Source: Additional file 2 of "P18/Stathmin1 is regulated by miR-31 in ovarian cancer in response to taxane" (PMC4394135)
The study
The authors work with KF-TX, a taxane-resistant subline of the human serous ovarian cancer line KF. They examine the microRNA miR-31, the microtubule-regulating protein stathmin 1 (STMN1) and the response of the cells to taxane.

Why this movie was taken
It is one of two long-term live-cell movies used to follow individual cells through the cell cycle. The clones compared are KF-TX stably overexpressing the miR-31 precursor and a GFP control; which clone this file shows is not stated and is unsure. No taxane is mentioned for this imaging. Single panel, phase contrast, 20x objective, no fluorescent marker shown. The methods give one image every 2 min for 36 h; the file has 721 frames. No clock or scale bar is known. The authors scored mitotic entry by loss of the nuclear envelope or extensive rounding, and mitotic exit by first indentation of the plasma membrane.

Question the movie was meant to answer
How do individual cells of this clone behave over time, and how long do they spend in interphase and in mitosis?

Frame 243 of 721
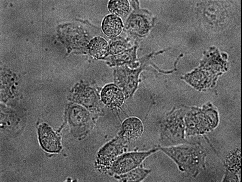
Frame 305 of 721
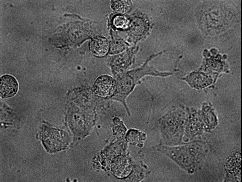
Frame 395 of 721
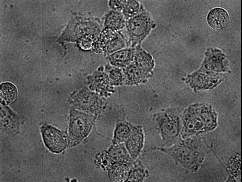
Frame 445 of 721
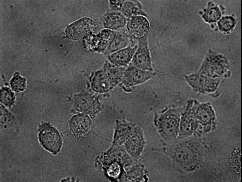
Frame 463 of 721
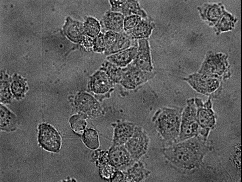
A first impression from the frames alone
Slow mitoses cluster in time, with fast ones before and mostly after. Seen: cells that rounded early took about 21, 12 and 10 distinct images to furrow. Most cells that rounded between about frames 205 and 300 took about 30, 40, 42, 55 and 66, and the bottom cell stayed round about 90. Most that rounded from about 313 onward were again quick (11, 13-16, 18, 21, 16), apart from one at about 37. The delay therefore looks partly episodic rather than a fixed trait of individual cells. Inference: a passing field-wide cause (temperature, medium, light dose or a late effect of the focus disturbance) or a semi-synchronous cohort carrying S/G2 damage could produce it. The fast cell at about 313 argues against a purely environmental cause. If the pattern is real, comparing mean mitotic time between clones could be confounded by time of entry.

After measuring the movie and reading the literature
Slow cell divisions bunch, cause unclear
In one film of drug-resistant ovarian cancer cells, all five or six cells that began dividing in one stretch were slow, but slow cells also occurred outside it and the sample is too small to tell a passing disturbance from ordinary differences between cells.

The tests that would settle this cannot be run: there is no second field of this clone, no blind rescoring, no temperature log and no marker of chromosomes or damage. The cause is therefore untested.

What is seen: I scored 19 roundings in close-ups. Eleven cells divided within 10-21 images; eight stayed round for 29 to about 97. All five cells that clearly entered in f205-300 were slow, six of six if a cropped top-edge cell entered late. Outside, two or three of the other 13 or 14 were slow. The first reader's durations mostly hold, but the pattern is less clean than reported: a cluster cell entering at f175 was slow and another at f487 too, entrants at about f167 and f195 were fast, the bottom cell collapses rather than furrows, and the left-edge cell is cropped. The 'fast cell at 313' rounds at about f328.

How strong: with the window left free, p=0.008 on the reader's list but 0.02-0.13 on mine, depending on a few edge or unclear cells; trends show nothing.

Cause: two arrested cells stayed round over 50 images after f325 while entrants at f328 and f377 finished in 10 and 21. A disturbance still acting then should not spare them. But a disturbance limited to f221-325 is not tested by this, because none of the 11 fast cells was in mitosis then. Further hints for a passing event are four slow exits within 28 frames (p=0.028, post hoc), a brightness step at f303-305, and a small minimum of motion at f255-300 that recovers afterwards and is absent from the other movie. Rounded, still cells could cause that dip, and motion was near normal when three of the slow cells entered.

The other movie, the miR-31 clone, does not show the pattern: two clear late entries stay round about 184 and more than 166 images. It may not have been filmed together.

Figure 6C identifies the main movie as the GFP control. The paper plots interphase, not mitosis, and supplement S.2-S.5 show no live imaging. Skewed mitotic times are known in untreated ovarian cancer cultures, and duration against entry time has been plotted under strong blue light, where it rises steadily.

I favour ordinary variation bunched by chance (about 50%), with a pre-damaged cohort (20%) and a passing disturbance (17%) open. The claim concerns 19 cells in one field only.

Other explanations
1) Cohort damaged before entry (S/G2 hit by the focus search, handling or light). About 20%. For: slow entries gather at f175-299; damage carried by each cell survives the overlap argument. Against: entrants at f167 and f195 were fast, f487 was slow; no marker.
2) Passing field-wide disturbance (temperature, medium). About 17%. For: no fast cell was in mitosis in f221-325; exits cluster; brightness step at f303-305; flicker-corrected motion 0.267 at f255-300 versus 0.277-0.288 before and 0.291 after, a small dip not seen in the other movie (raw difference also lowest in the window). Against: the dip is only about 4-8% and could come from still, rounded cells; motion at f205-255, when three slow cells entered, is near normal (0.277); texture turnover shows mainly a slow decline (0.48/0.43 in the window, 0.51 before, 0.46/0.40 after); two arrested cells were not released; f175 began before and f487 after. The brightness step may be display rescaling during a shiny cell event.
3) Cumulative phototoxicity. About 3%. Predicts longer mitosis with later entry; Spearman rho -0.03 to -0.14.
4) Scoring or edge artefact as the whole story. About 10%. 3 of 8 slow cells are cropped or end without a clean furrow and a fourth has unclear fate; but the other 4 (f221, f239, f243, f487) rounded and divided.

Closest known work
Nearest: PMC10620154 (opened), which plots mitotic duration against entry time after imaging start (Fig. 2b, 150 RPE1 cells) and finds later entrants slower under strong blue light. Same: duration depending on entry time in a film. Differs: monotonic rise, fluorescence light; here a mid-film bunch and no trend. What would be new is only a rise-and-fall pattern, which 19 cells do not establish.
PMC7018727 (opened by passages): untreated ovarian cancer cultures with protracted, widely spread, skewed mitoses. Same: fast and slow mitoses without drug. Differs: patient models with GFP-histone; no entry-time clustering in the passages read.
PMC4394135 (source, opened): interphase only.
PMC3180452 (abstract only): automated interphase and mitosis timing.
PMC12008674 (abstract only): WEE1 inhibition shortens G2 and leads to mitotic delays; relevant to rival 1 only.

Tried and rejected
Cooling test: texture turnover declines slowly with no clear dip, but flicker-corrected motion shows a small minimum at f255-300, so cooling is not rejected, only weakly supported; sensitivity to a real temperature change could not be calibrated. Drift and sharpness: no jump in the window; brightness step at f303-305 left open. Brightness flicker shared by the two movies: |r| at most 0.12 at lags -3 to 3, no evidence of shared recording; early focus contrast correlates (r=0.68, first 60 images), which common start-up settling could give. Monotonic and quadratic trends: not significant. My first draft called the reader's interpretation unsupported because fast cells overlap slow ones; withdrawn, since no fast cell was in mitosis in f221-325. Searches on inherited mitotic duration, premitotic damage and KF-TX mitosis gave no closer case.

